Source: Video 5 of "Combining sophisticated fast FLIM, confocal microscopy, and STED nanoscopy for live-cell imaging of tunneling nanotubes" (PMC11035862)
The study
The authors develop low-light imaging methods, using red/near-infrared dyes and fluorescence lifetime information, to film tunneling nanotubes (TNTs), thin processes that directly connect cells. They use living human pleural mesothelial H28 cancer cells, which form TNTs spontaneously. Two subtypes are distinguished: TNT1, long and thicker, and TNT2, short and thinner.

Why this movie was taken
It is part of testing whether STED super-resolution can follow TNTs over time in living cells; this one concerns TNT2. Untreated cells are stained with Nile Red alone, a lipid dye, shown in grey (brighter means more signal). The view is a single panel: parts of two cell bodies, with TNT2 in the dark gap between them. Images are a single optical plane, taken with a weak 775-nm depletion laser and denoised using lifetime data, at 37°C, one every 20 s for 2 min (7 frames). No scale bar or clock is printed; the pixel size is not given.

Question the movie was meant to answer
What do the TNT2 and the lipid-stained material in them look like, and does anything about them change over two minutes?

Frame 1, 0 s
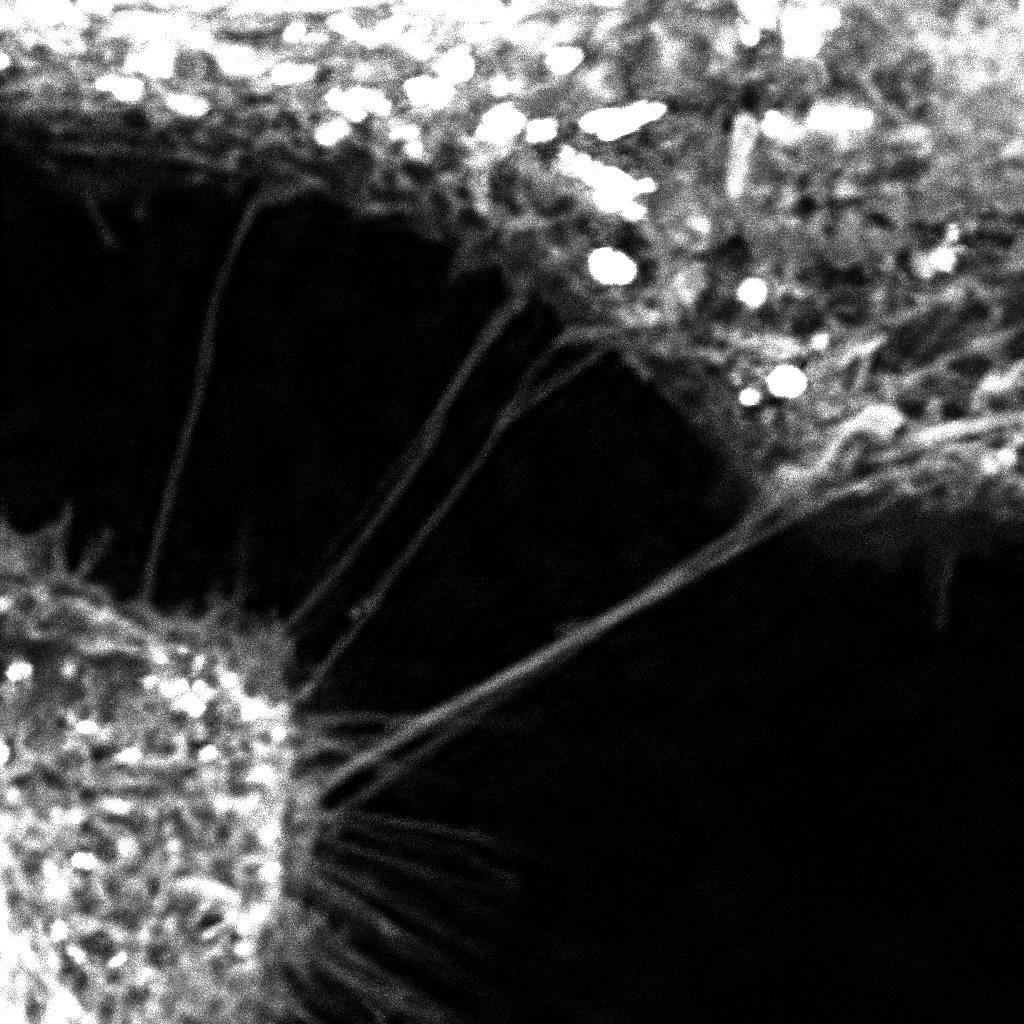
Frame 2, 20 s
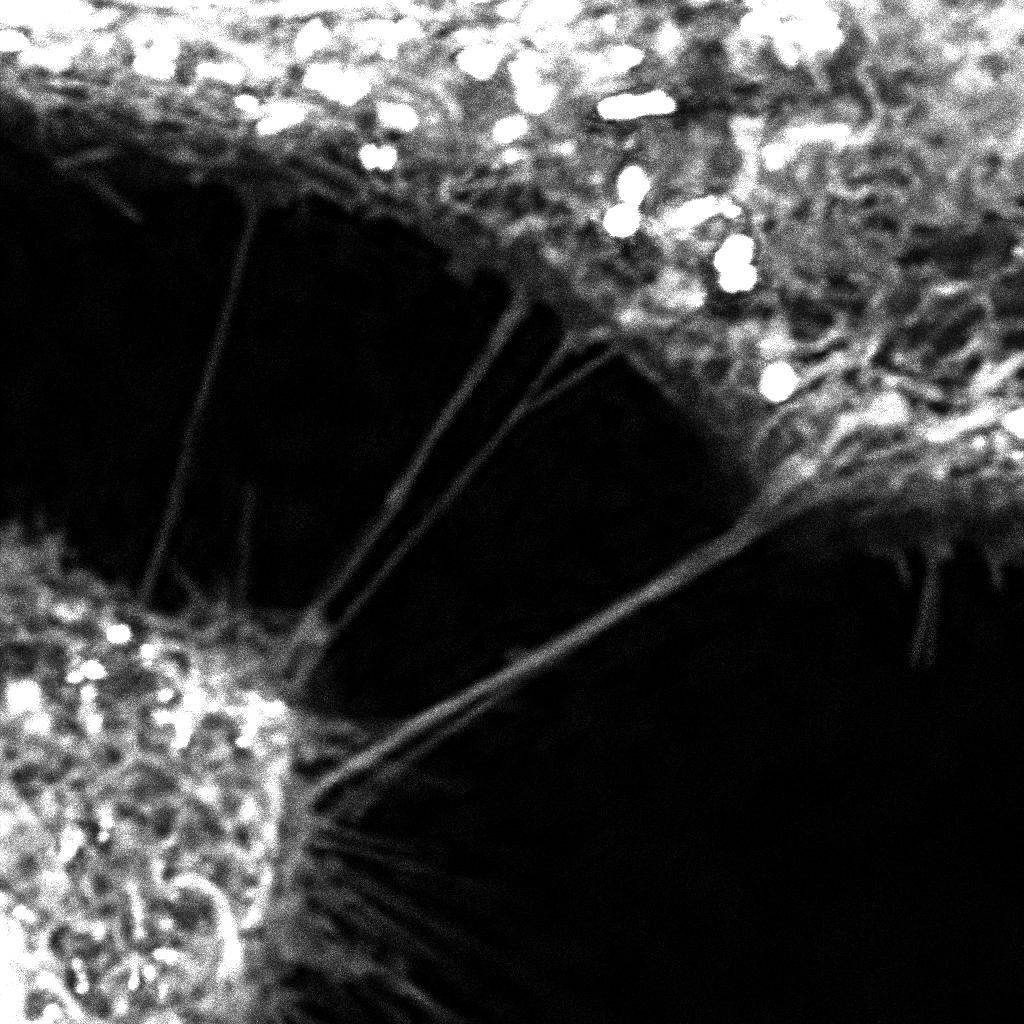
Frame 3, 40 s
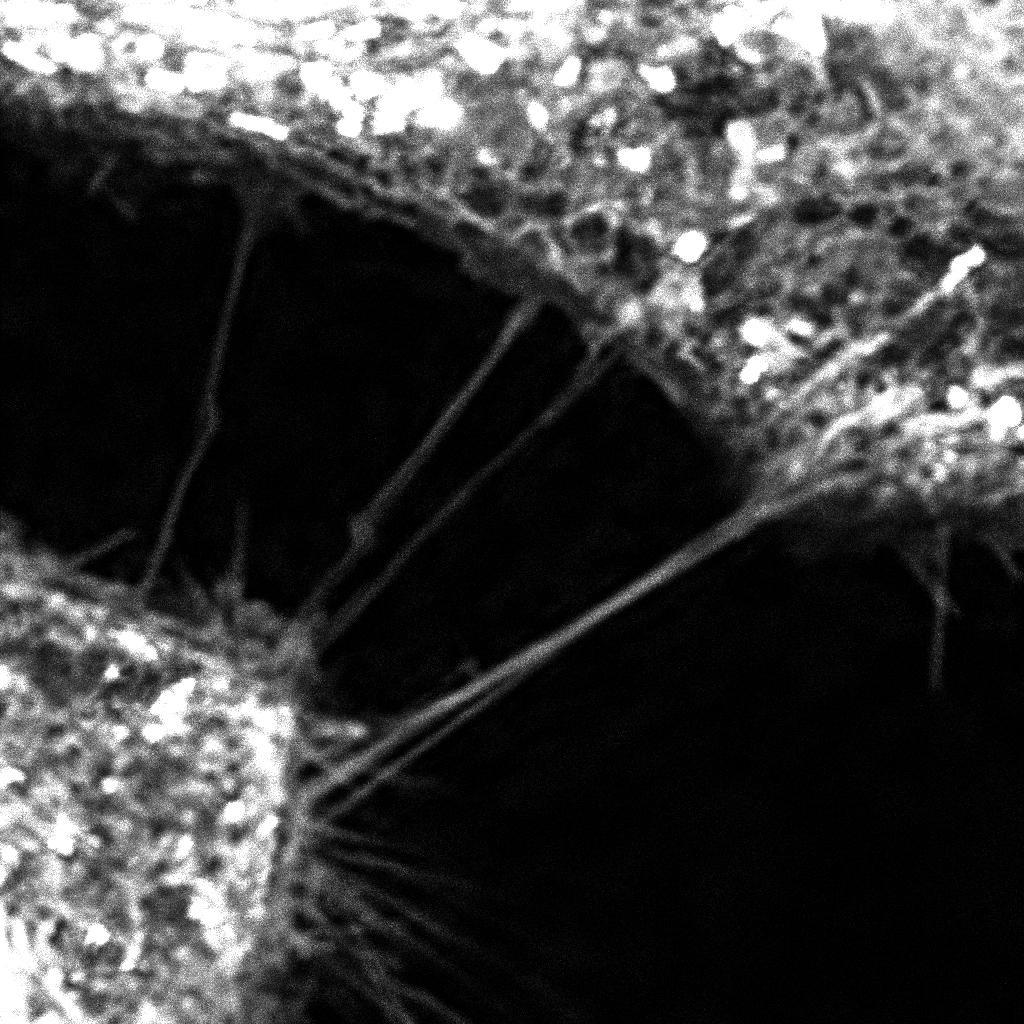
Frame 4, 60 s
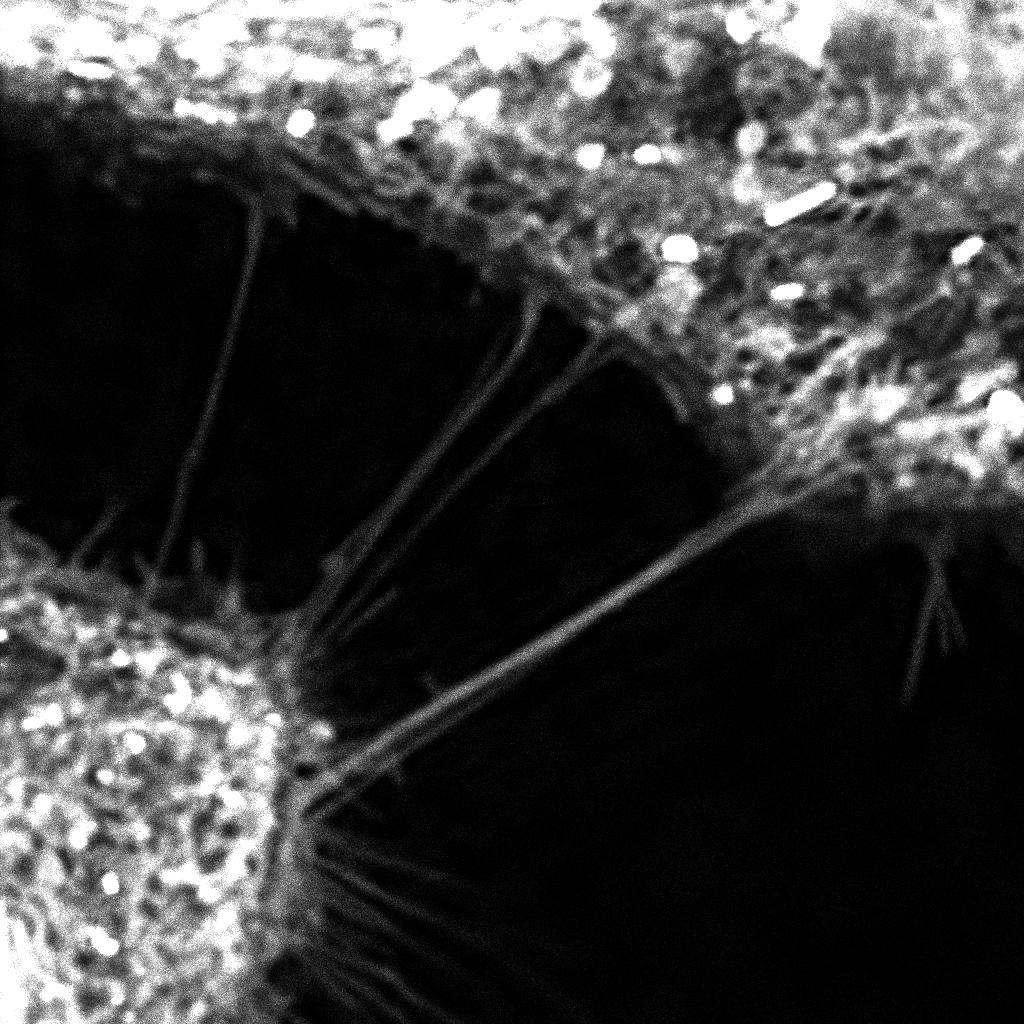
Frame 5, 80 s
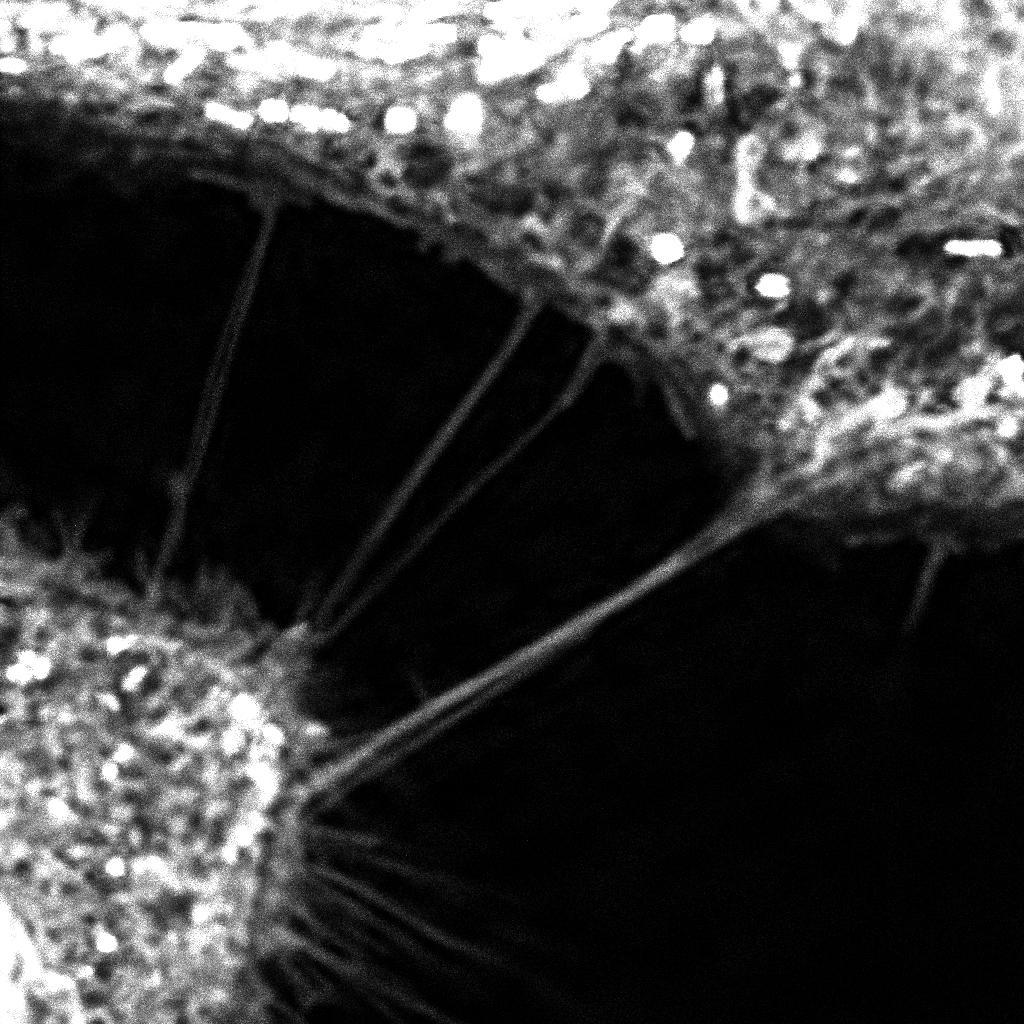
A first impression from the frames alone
Small membrane features on three separate connections all travel toward the same cell. Seen: the middle process's swelling steps toward the lower cell from 0 to 60 s, the outermost process's bulge from 40 s until it reaches the margin at 120 s, and the thick connection's spur throughout, with no resolved backward step. Established: actin retrograde flow in filopodia carries surface features toward the cell body that owns the filopodium. Inference: if actin flow carries these features, most of these bridges are extensions of the lower cell, so the direction would show which cell made each connection in an otherwise unmarked pair.

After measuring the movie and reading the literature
Membrane bumps on cell bridges share one direction
On 3 of 4 thin bridges between one pair of cells, a small membrane bump slides toward the same cell at about 3-4 micrometres per minute. The fourth bridge, and a thicker bridge in another movie, show motion both ways, so direction alone does not reveal which cell built a bridge.

What could not be tested comes first: these files hold no actin label in the bridges of interest, no marker that tells the two cells apart, and only one cell pair. The claim that direction shows which cell made a bridge is therefore untested, and two findings here count against using direction that way.

The observation itself holds. Two H28 cells are joined by four thin bridges. On 3 of the 4, one small feature advances toward the lower cell: a bump on the outer bridge at 2.9 µm/min, a swelling on the middle bridge at 4.3, and a side spur on the thick connection at 2.7, slowing as it goes. The field does not drift. Most peaks stand far above noise; the outer bump is faint in frames 1, 2 and 4 and the middle swelling in frame 1. On the fourth bridge a fork moves toward the upper cell for about 80 s and later back. Three matching directions would occur one time in four by chance.

The cause is inferred. TNT2 contain actin but no tubulin or vimentin according to the authors. Retrograde actin flow in protrusions runs at 1-5 µm/min and drags surface particles along, so the speeds fit. A spur outside the shaft is easier to explain by a moving surface than by cargo inside. I give this about 50%.

Ownership does not follow. Several bridges hold two strands. A bump could be the tip of an upper-cell strand sliding down a lower-cell strand, which reverses the conclusion; the last frame of the outer bridge looks like that. Mass measurements were inconsistent. Oppositely directed tips are known inside TNT bundles.

The same-dye movie of 1 TNT1 shows ripples moving outward to both cells. A first permutation test lacked power; a second, chosen afterwards, gave 0 of 300. The still zone shifts between halves of the movie, and the bridge swings and its length was not measured, so stretching remains possible. Side spikes on a TNT1 in V1 looked nearly still.

The paper already reports Nile Red puncta in TNT2 moving "toward H28 cell bodies" at 4.86 µm/min and circles two of these three features in Fig 5B, reading them as possible lipid cargo; a reviewer suspected swelling. In what I read it does not name a common destination, mark the spur or discuss bridge origin. Figures other than Fig 5 were not opened.

Verdict: real, partly reported motion that resembles known retrograde transport; mechanism inferred, ownership undecided.

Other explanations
1. Tip of an upper-cell protrusion growing or being pulled down along a lower-cell strand (about 25%); gives the OPPOSITE owner. For: on the outer shaft two strands join at the bulge in frame 5, and in frame 7 the shaft seems to end in the bulb; in the middle shaft, mass above the swelling is about 1.6 times that below in frame 3 (about 550-570 vs 350). Against: frame 2 shows little drop (about 560 vs 500), the outer shaft shows no consistent drop, and in middle-shaft frames 5-7 the mass step persists or moves back after the swelling has gone. Cryo-EM has shown oppositely directed tips in bundled TNTs.
2. Lipid or vesicle cargo inside the bridge, the authors' reading (about 15%). For: compact bright bulb on the outer shaft in frames 6-7, bright knot in the middle in frame 2. Against: the middle swelling is broad and the spur is a side process. A reviewer suggested membrane swelling.
3. Zipping/unzipping of forked strands (about 10%; likely for the inner-shaft fork). Against: does not make an isolated spur or bulb.
4. Drift, noise or repeated frames: rejected.
5. Coincidence: if directions were random and independent, three would agree 1 time in 4 (inference), so agreement alone is weak.

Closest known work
Nearest, PMC11035862 (source, opened): same movie, 2 of the 3 features and similar speeds; read as cargo, with no ownership argument.
Nearest elsewhere, PMC2518865 (opened): particles on HeLa filopodia/retraction fibres are carried to the cell body at 2.2 ± 0.8 µm/min, matching photoactivated actin flow of 2.5 ± 0.9; blocked by actin/myosin drugs. Same: direction, speed range, actin protrusion. Differs: tagged particles, flow measured.
PMC6341166 (opened): neuronal TNTs are bundles with tips from opposite directions; one-way transport per tube inferred, opposite polarities speculated. Static cryo-EM.
PMC10711657 (opened by word search): retrograde flow competes with tip polymerization in pulled nanotubes.
PMC13105407 (opened by word search): review, retrograde flow at the TNT shaft base.
PMC13237313 and PMC7018976: abstracts only.
Left as new: only that the two marked features share a destination with an unmarked spur on a third bridge, that a fourth bridge disagrees, and the outward motion in one TNT1. The search covers open papers by title and abstract only, so absence is weak.

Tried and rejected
Mass above versus below each bulge, to test for an overlapping tip: inconsistent, and disturbed by strands leaving the window and by margin glare.
V4: first kymograph used a wrong axis and missed the TNT1; redone in a check. Lag-2 shifts along the TNT1 run from -6 to +16 px per 40 s (-0.53 to +1.42 µm/min) and flip sign under time reversal. A slope-only permutation test did NOT separate true from shuffled order (null SD 0.032 vs slope 0.030). I then changed the statistic to rank plus mean peak correlation (0 of 300 shuffles; 0.77 vs null maximum 0.43); this choice came after the first test failed and shuffling does not exclude stretching. The two halves of V4 agree only partly: the still zone shifts (about 480-540 px in the first half, between 240 and 300 px in the second) and one first-half window (660 px) is slightly reversed, -1. At lag 4 the lower-end shifts hit the search limit. Cells in V4 move by up to 60 px and the TNT1 swings off the fixed strip at its upper end late; its length over time was not measured.
Automatic peaks missed the inner-shaft node in frame 5 and the middle swelling in the glare. Free filopodia as a direction control could not be followed at 20 s. Actin side spikes on a TNT1 in V1 looked near-stationary over 3 min by eye, which goes against general rapid carriage of side processes, though on another bridge type.

